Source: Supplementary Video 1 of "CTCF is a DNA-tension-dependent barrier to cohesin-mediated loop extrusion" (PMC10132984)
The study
The authors image purified human proteins on single DNA molecules in vitro to ask how CTCF affects cohesin, which can extrude DNA into loops. No cells are filmed.

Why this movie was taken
It is an example of the loop-extrusion assay without buffer flow. A 31.8 kb DNA, tethered at both ends, carries one CTCF site about 9.7 kb from one end, with CTCF's N terminus facing the longer side. HeLa-derived CTCF and cohesin, recombinant NIPBL–MAU2 and ATP are present, at 37 °C. Red: DNA (Sytox Orange); a loop appears as a brighter spot. Cyan: CTCF (JF646). Left: side and top cartoons, only roughly to scale; the arrow tip is CTCF's N terminus and dot diameter represents loop size. Middle: median-filtered images. Right: kymographs of DNA, CTCF and merge, above plots of loop size (red), loop–CTCF distance (white) and positions. Frames 0.4 s apart, 0 to 117.6 s; vertical scale bar probably 2 µm, as in the matching figure.

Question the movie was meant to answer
What happens to the DNA loop, in size and position, relative to CTCF over time?

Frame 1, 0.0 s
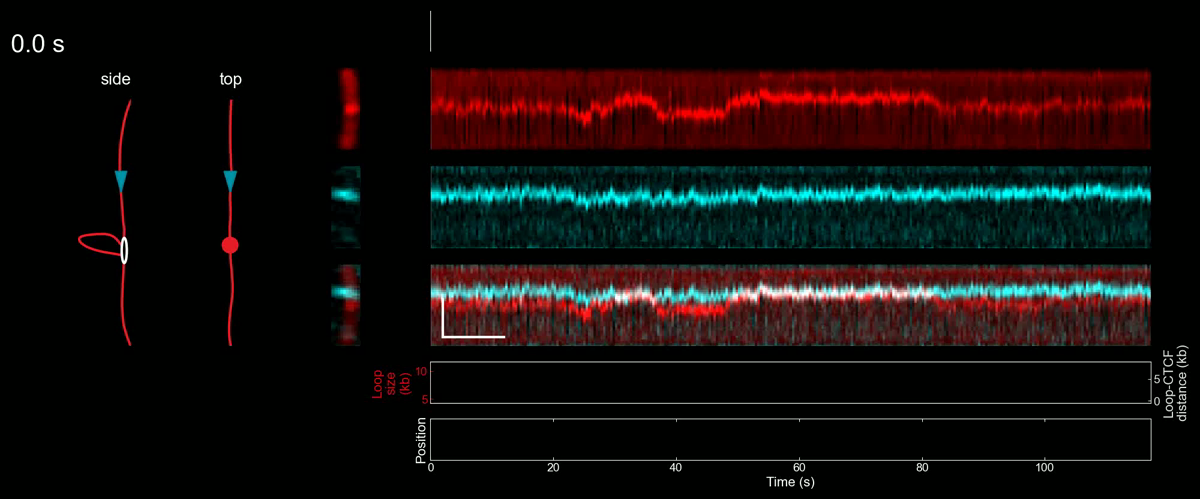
A single cohesin has probably already built a loop on this DNA and holds it a short way from CTCF, on the side that CTCF's N terminus faces. Cohesin itself is unlabelled, so its presence is inferred from the DNA: Sytox Orange shows one bright spot where extra DNA is gathered, while CTCF forms a separate spot nearer the closer tether, as expected for its site 9.7 kb from that end. The loop therefore predates the recording, and its size is not yet plotted.

Cohesin is an ATPase that, with NIPBL–MAU2, reels DNA into loops. Because both DNA ends are fixed, any growth must use up slack and raise tension, and other work shows that sub-piconewton tension can stall extrusion. CTCF grips its site with zinc fingers, and its N terminus can bind cohesin. In cells, loops tend to end at CTCF sites whose N termini face into the loop, so this cohesin lies on the side from which CTCF is expected to act.

The experiment asks whether cohesin on meeting CTCF stops, passes, turns round or lets the loop shrink. The kymographs already display the whole record, with the loop and CTCF apart at first and overlapping later; the coming frames should tie those encounters to loop size.

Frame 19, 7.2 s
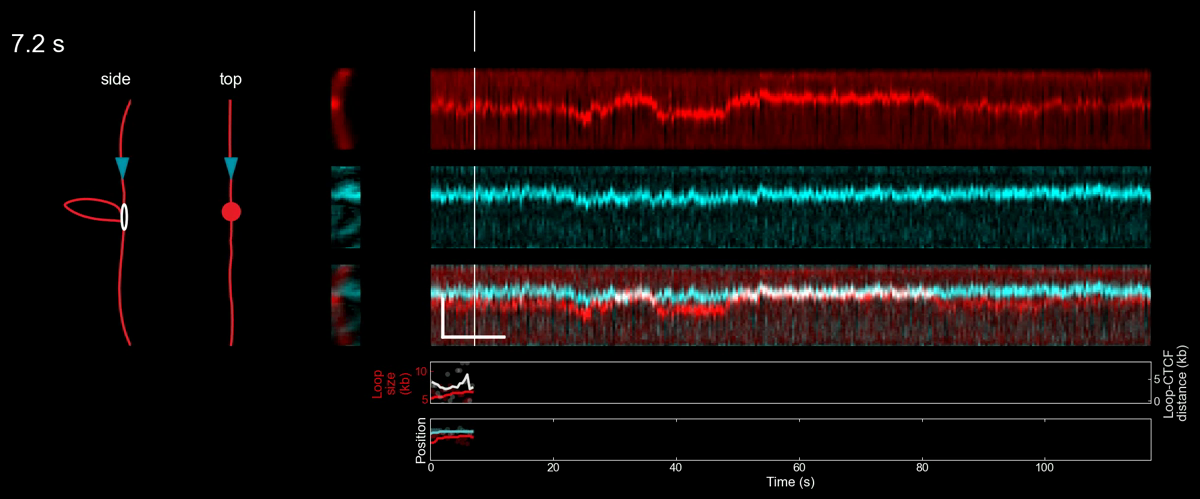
Cohesin is holding its loop but is probably not yet enlarging it, and it has not engaged CTCF. The smoothed size trace creeps from just above 5 kb to about 6.5 kb, but the loop's share of the DNA fluorescence shows no upward trend over these seven seconds. Steady growth at 0.2 kb per second should have shown, so the creep is more likely a smoothing effect at the start of the record than slow reeling. Cohesin on slack DNA is reported to reel 0.5–1 kb per second (PMC10132971), so this motor is resting or braked.

The loop does not close on CTCF. After about 4 s it shifts roughly 0.2 µm farther away, and about a kilobase is added to the DNA between the loop and the tether on CTCF's side, while CTCF stays on its site. The distance trace's rise to about 5–6 kb near 6 s is therefore probably partly a real excursion. With loop size unchanged, it fits DNA slipping through cohesin, leaving the loop on CTCF's side as it enters on the other. Thermal bending of the DNA, which bows sideways without flow, could account for part of it.

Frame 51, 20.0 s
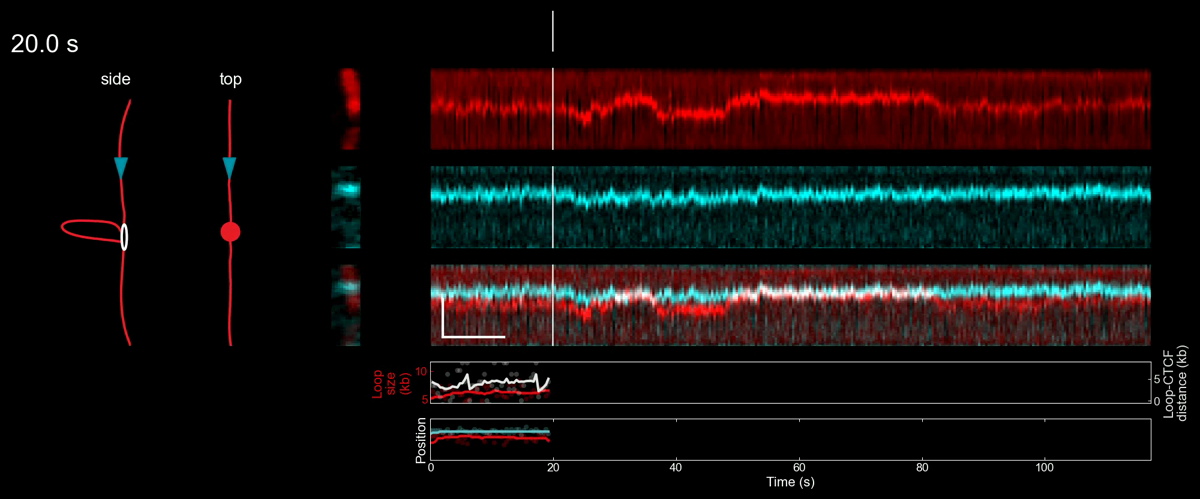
Cohesin keeps its loop at constant size, near 6.5 kb on the smoothed trace, with no sign of growth over these 13 seconds. CTCF is probably not the cause, because it remains a separate spot with roughly 4–5 kb of DNA between it and the loop. Tension could be a brake, since both ends are fixed, but it is low: DNA held about 3.5 µm end to end with a loop this size should carry only roughly 0.08 pN. SMC motors stall at tenths of a piconewton (below 0.8 pN for cohesin, PMC10132971). An idle motor, or reeling balanced by slippage, would look the same.

The loop is not fixed in place. It lies closer to CTCF at about 7–10 s, then shifts roughly 0.2 µm away, as about 2 kb of DNA is added on CTCF's side without a change in loop size, and stays there to 20 s. That suggests small passive slips of DNA through cohesin. The plotted dip in distance to about 2 kb near 18 s has no matching movement of the loop, so it is probably noise rather than a CTCF encounter.

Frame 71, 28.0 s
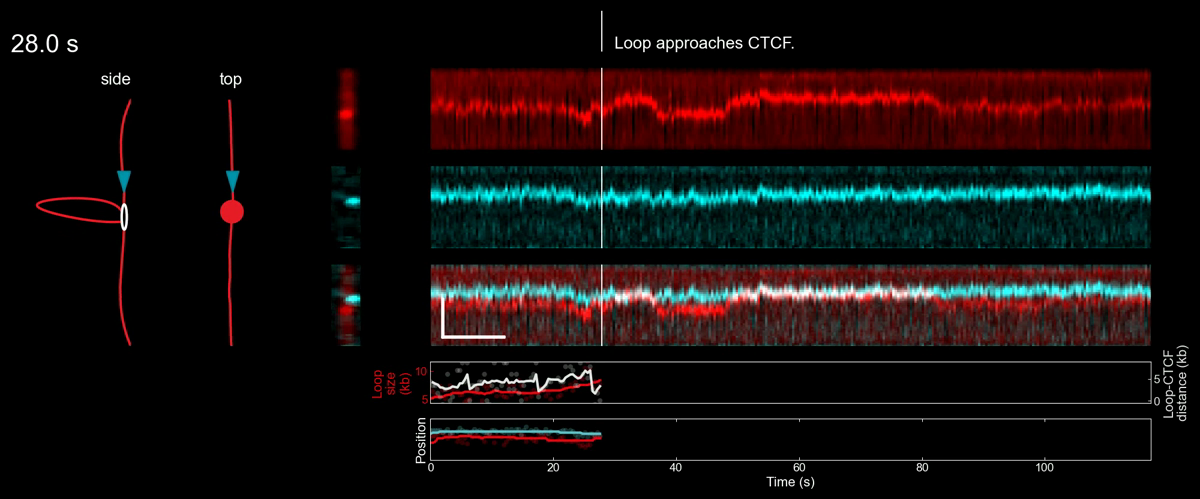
Cohesin has extruded in a burst and then lost part of the gain. Smoothed loop size climbs gently from about 6.5 to just above 8 kb, but the loop's own brightness shows most of the growth between about 21 and 25 s. The loop gains around 5 kb at roughly 1 kb per second, close to the rate reported on slack DNA (PMC10132971). The earlier plateau was therefore a reversible pause, not a final tension-limited stall.

The DNA comes mainly from the longer, far side: that arm shortens by about 4 kb while DNA on CTCF's side hardly changes. As the far arm shortens, the loop moves about 0.4 µm away from CTCF's tether and CTCF is drawn after it.

The loop then springs back toward CTCF within a second near 26 s, as the caption marks. This is probably not reeling from CTCF's side: the loop dims by about 3 kb, the far arm regains a similar amount, and CTCF's arm stays nearly the same. Cohesin has probably let DNA slip back out of the loop, so the far arm lengthens and the loop's position relaxes. The spots nearly merge at 26.8 s but are separate at 28 s, about 3–4 kb apart: CTCF has not yet captured cohesin.

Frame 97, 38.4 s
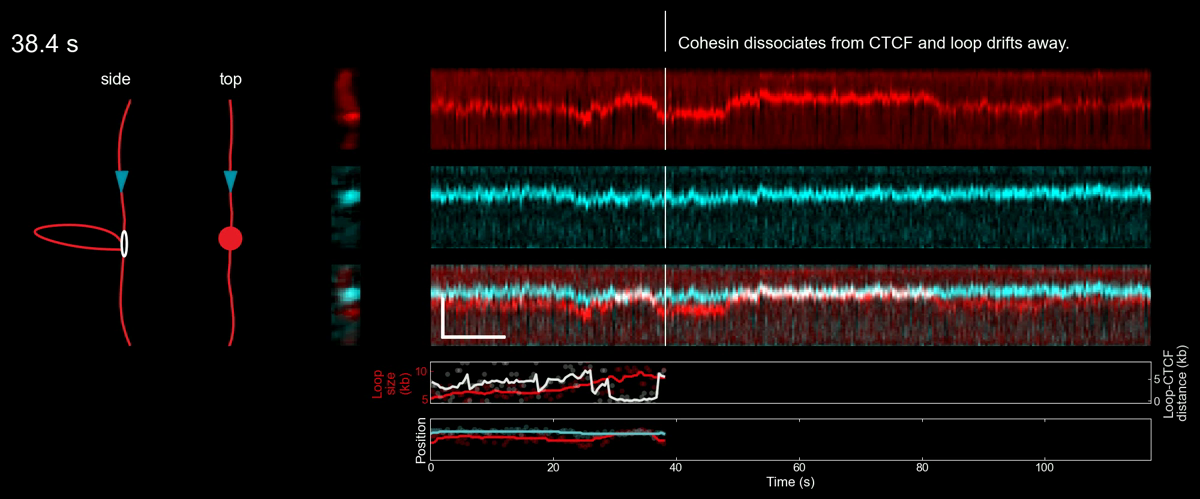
CTCF has probably captured cohesin for about seven seconds and then lost it. Near 30 s the loop covers its last 4–5 kb abruptly, within about a second: DNA on CTCF's side shortens by that amount, most of it reappears in the far arm, and only one or two kilobases stay in the loop. Cohesin therefore probably slid much of the way. Loop and CTCF stay within roughly 0.5 kb and separate to about 5–6 kb at 37–38 s. The sustained overlap suggests a real encounter, unlike the earlier brief dips. Cohesin arrived facing CTCF's N terminus, which can bind its RAD21–SA2 subunits (PMC7645679), but the binding itself is not resolved.

Loop size wavers around 9 kb during contact; the caption says it stops growing. CTCF may be blocking cohesin, but the loop also did not grow for its first 20 s without contact, so an idle motor or tension could contribute.

CTCF stays on its site afterward, so the link to cohesin broke, not CTCF's grip on DNA. At about 37 s the loop jumps away at nearly constant size, as 4–5 kb returns to CTCF's side and the far arm shortens to match. Such an exchange in under a second is too fast for reeling, so DNA probably slipped through cohesin. Capture was reversible and did not dissolve the loop.

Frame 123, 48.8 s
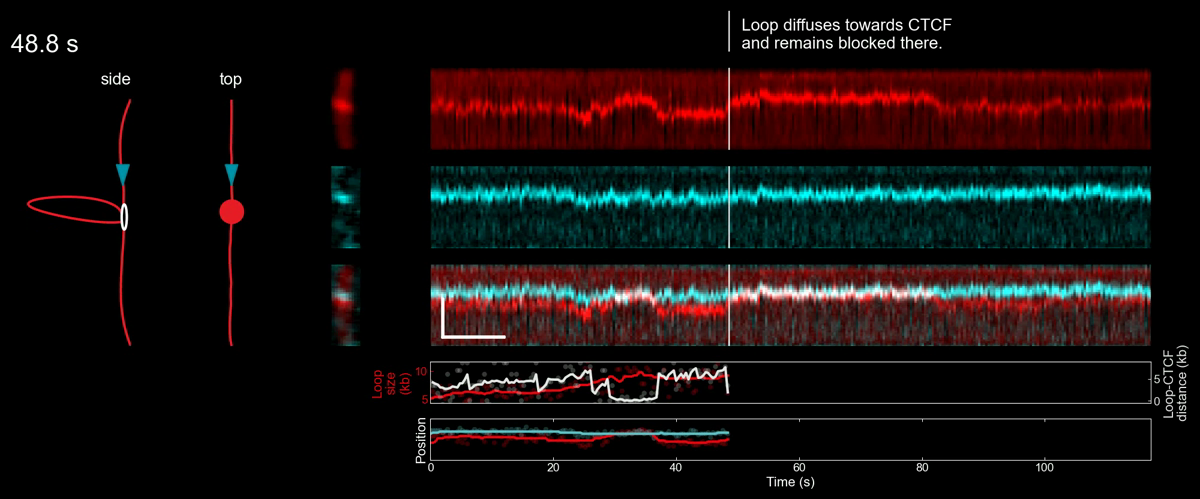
Cohesin holds its loop away from CTCF for about ten seconds, then returns quickly without letting go of the DNA. Through roughly 47 s the loop stays about 5–7 kb from CTCF at a nearly steady size near 9 kb, and CTCF remains on its site. This lack of growth without contact means that the slowed growth during the earlier encounter cannot be credited to CTCF by itself. Tension could be stalling the motor, although it should still be only about 0.1 pN at this loop size, and an idle motor would look the same.

At about 48 s the distance drops to roughly 2 kb within a second, and the spots begin to overlap. DNA on CTCF's side shortens by several kilobases while the far arm lengthens by a similar amount, and the loop does not gain. DNA is therefore probably slipping through cohesin, entering on CTCF's side and leaving on the other. This fits the caption's "diffuses": thermal sliding in either direction, with no need for attraction by CTCF. The loop has only just arrived, so whether CTCF recaptures it must be judged by how long it stays.

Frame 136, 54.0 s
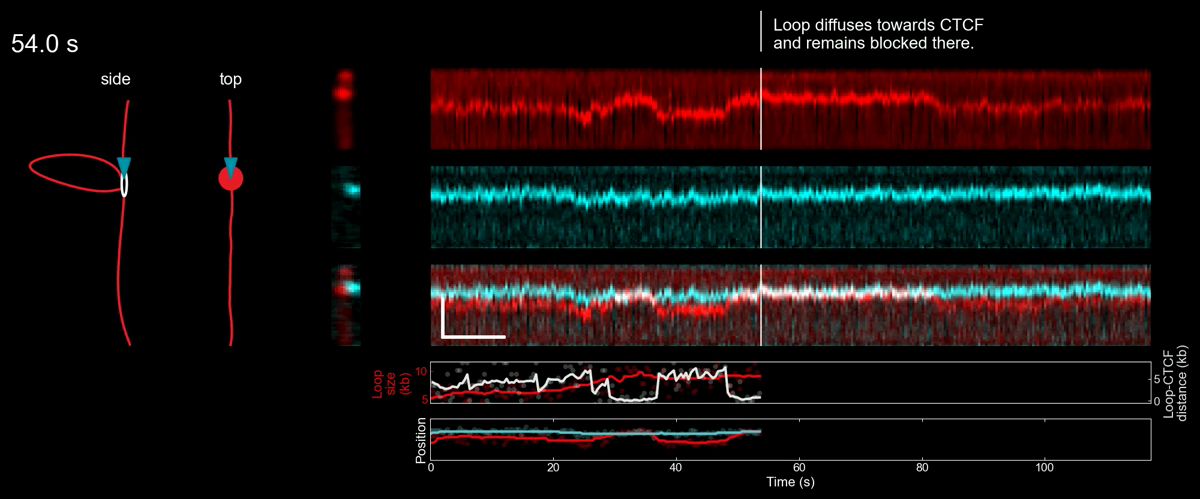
CTCF has probably caught cohesin again. The loop covers the last roughly 2 kb by about 50–51 s and then stops at CTCF instead of passing to its far side, leaving at most about 1 kb between them. Loop size stays near 9 kb, and the far arm has gained about what CTCF's side lost, so this approach was sliding: DNA entering on CTCF's side was balanced by DNA leaving on the other.

Stopping exactly at CTCF suggests that something holds cohesin there, most simply CTCF's N terminus, although a plain physical obstacle under a stalled motor would look similar over these 3–4 s. Steadiness alone is weak evidence, because the loop also kept its place for about ten seconds when away from CTCF.

At about 54 s the loop and CTCF shift together, roughly 0.2–0.3 µm toward CTCF's tether, while the DNA in the loop and on each side stays about the same. The DNA has therefore moved as a whole, carrying both, perhaps by thermal motion or release of a transient surface contact. Staying together through this is what a bound pair would do, but two neighbours on the same DNA would also move together. CTCF sits beside the loop rather than on it at 54 s, probably from sideways DNA motion.

The lack of growth still cannot be credited to CTCF, because the loop had already stalled at this size without contact.

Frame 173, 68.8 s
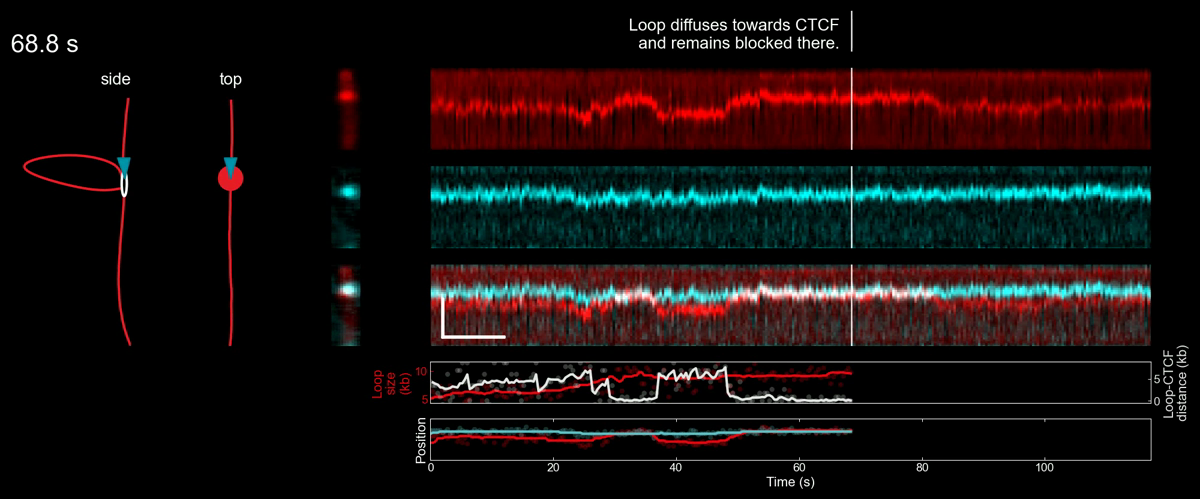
CTCF is still holding cohesin at its site, now for about 18 s, more than twice as long as the first encounter. The loop–CTCF distance briefly rises to just above 1 kb near 55 s, then settles within roughly 0.5 kb from about 60 s, while both signals keep overlapping and CTCF stays on its site.

A simple obstacle would stop cohesin passing but leave it free to slide back, as it has done abruptly before. The lack of retreat therefore leans toward binding, probably through CTCF's N terminus. It is not decisive, because cohesin also rested about ten seconds without contact between its slips, and a motor pushing weakly against CTCF could look similar.

Loop size stays near 9 kb and the DNA on each side does not change, so cohesin is neither shrinking nor releasing its loop. A rise of about half a kilobase near 65 s is within the scatter. Tension or an idle motor would explain the stall equally well.

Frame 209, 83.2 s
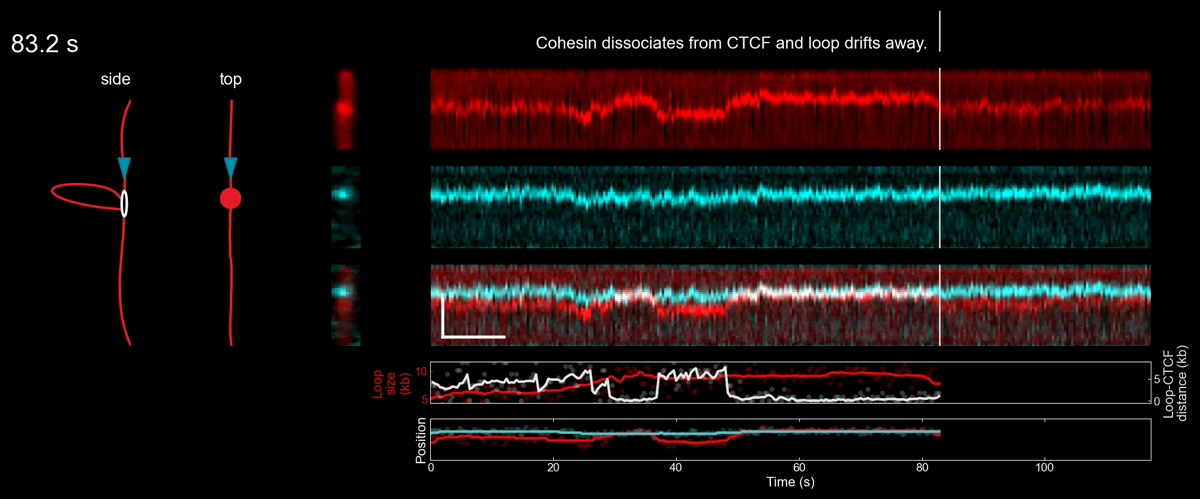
CTCF holds cohesin until about 82 s, then the contact breaks and the loop shrinks. The second encounter thus lasted roughly 30 s, against about seven for the first. Until then the loop stays within about 1 kb of CTCF at near 9 kb, and the slight rise after about 65 s does not last, so it was probably noise.

By 83.2 s the smoothed loop size has fallen to about 8 kb. The loop spot already lies clearly apart from CTCF, with roughly 2 kb more DNA between loop and tether on CTCF's side; the plotted distance of about 1 kb lags behind. CTCF remains on its site, so again the link to cohesin failed. So far the DNA gained on CTCF's side is similar to or somewhat larger than the loss from the loop, which fits DNA slipping out on that side, probably pulled by the weak tension. The earlier departure kept loop size nearly constant.

CTCF may have been stabilising the loop, but separation and dimming both begin within about half a second near 82 s and cannot be ordered. The loop also kept its size without CTCF at 38–48 s. A weakened DNA grip by cohesin could explain both changes.

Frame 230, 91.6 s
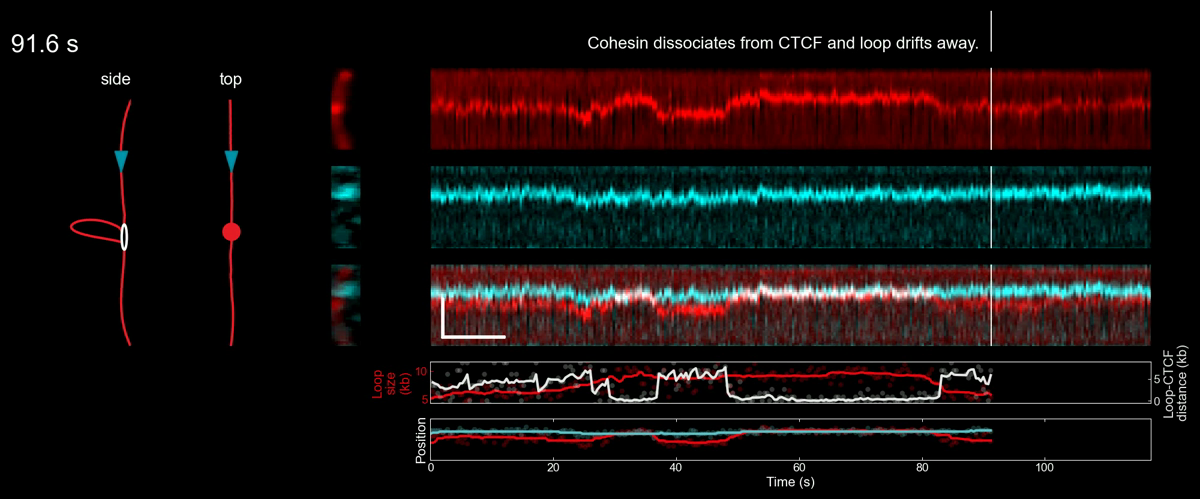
Cohesin has lost CTCF but still holds a smaller loop, so the release was not a complete collapse. The smoothed loop size falls from about 9 kb near 81 s to about 6.5 kb by 85 s, then levels off near 6 kb. The loss itself takes only two or three seconds, which fits DNA slipping through a weakened grip.

The loop–CTCF distance jumps to about 6 kb by 84 s and stays mostly at 5–7 kb, apart from a brief return toward CTCF near 90–91 s. The gap is larger than the loss from the loop. The far arm also shortens by about 2 kb as CTCF's side gains about 4 kb, so cohesin probably slid as well, taking in DNA on its far side as more left toward CTCF.

CTCF remains on its site. The smaller loop should have eased tension only slightly, from roughly 0.1 to 0.08 pN, because the DNA is slack at either size. It does not regrow over several seconds, so cohesin is probably paused or its reeling is cancelled by slippage.

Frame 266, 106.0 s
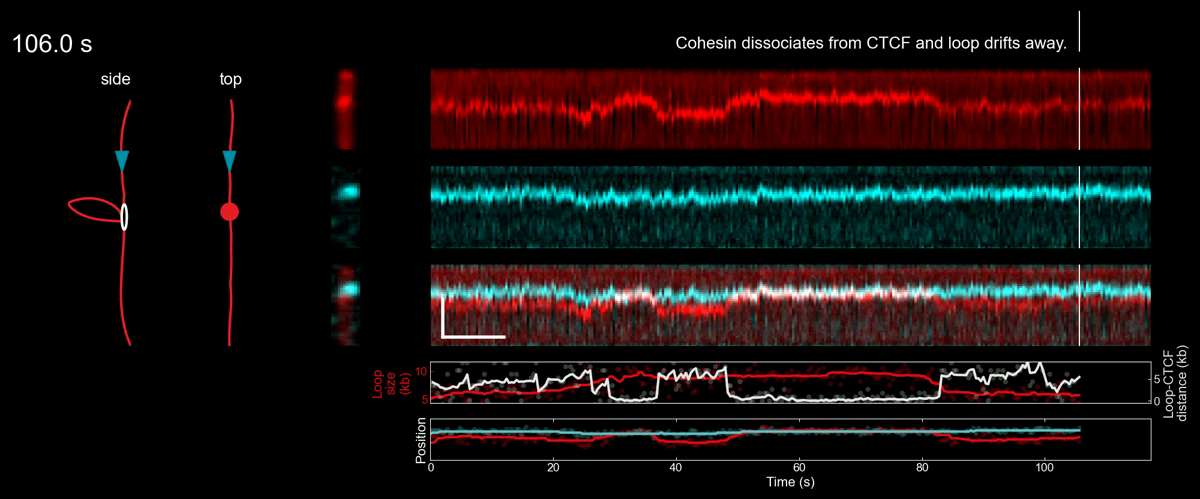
Cohesin keeps its smaller loop without extruding or being recaptured by CTCF. The smoothed loop size stays near 6 kb throughout these 14 s, so the rapid slippage after release has stopped and cohesin still grips the DNA at the loop's base. Tension alone is a poor explanation for the lack of growth, because this same loop grew from about 6.5 to 9 kb earlier. The motor is more probably idle, perhaps after losing NIPBL–MAU2, which extrusion needs (PMC9170158) but which is not visible here, or its reeling is cancelled by slippage.

Cohesin does approach CTCF once more. At about 101–103 s the loop spot moves roughly 0.25 µm toward CTCF, leaving about 2–3 kb between them, and DNA shifts from CTCF's side to the far arm with no change in the loop. It returns within about a second after 103 s. That fits sliding in both directions, and cohesin turns back without a sustained overlap, so there is no third capture. The earlier plotted rise to about 8 kb at 97–100 s has no matching shift of DNA between the arms, so it is probably mostly noise from a dim loop. CTCF remains bound.

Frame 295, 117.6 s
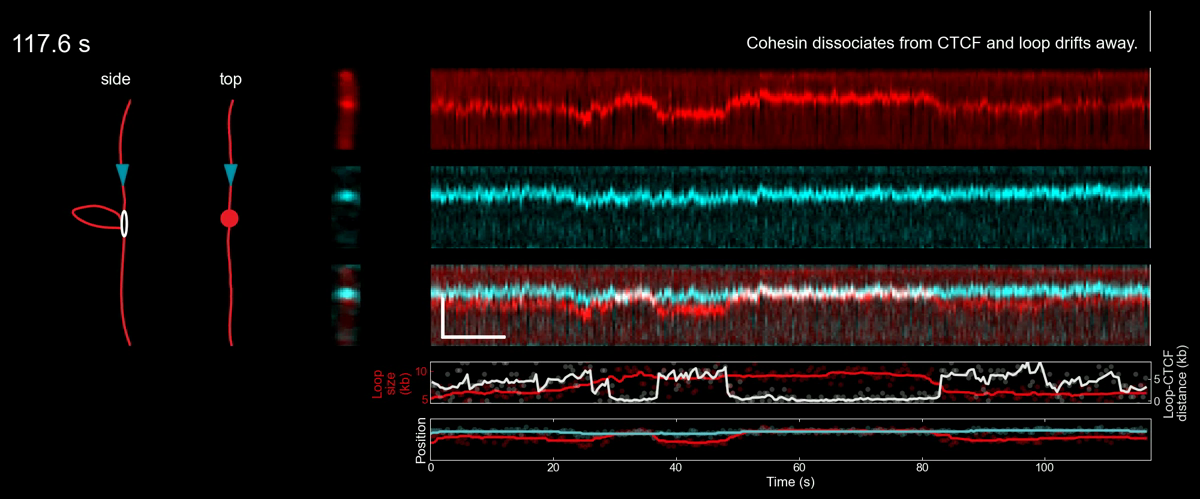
Cohesin ends the recording still holding a loop of about 6 kb, neither extruding nor firmly held by CTCF. The plotted loop–CTCF distance reaches about 6 kb near 111 s, then falls to 2–3 kb and stays near 3 kb. The loop spot does move about 0.15 µm closer, and CTCF's side loses roughly a kilobase, so this is probably a modest slide exaggerated by noise. Loop size on the smoothed trace does not change, which makes sliding likelier than reeling. The loop dims for about two seconds near 110–112 s and then recovers, probably a fluctuation in its shape or focus rather than lasting loss. The DNA bows sideways at about 110 s, but it swings much the same earlier, with large loops as well as small, so this does not report a change in tension.

Over the whole movie, cohesin twice reached CTCF from its N-terminal side, stayed about 7 and 30 s, and was not seen to pass. CTCF therefore probably acted as a reversible barrier and anchor, outlasting both contacts on its site. Lasting shrinkage came only around the second release, so whether losing CTCF caused or merely accompanied that loss cannot be settled from one molecule.

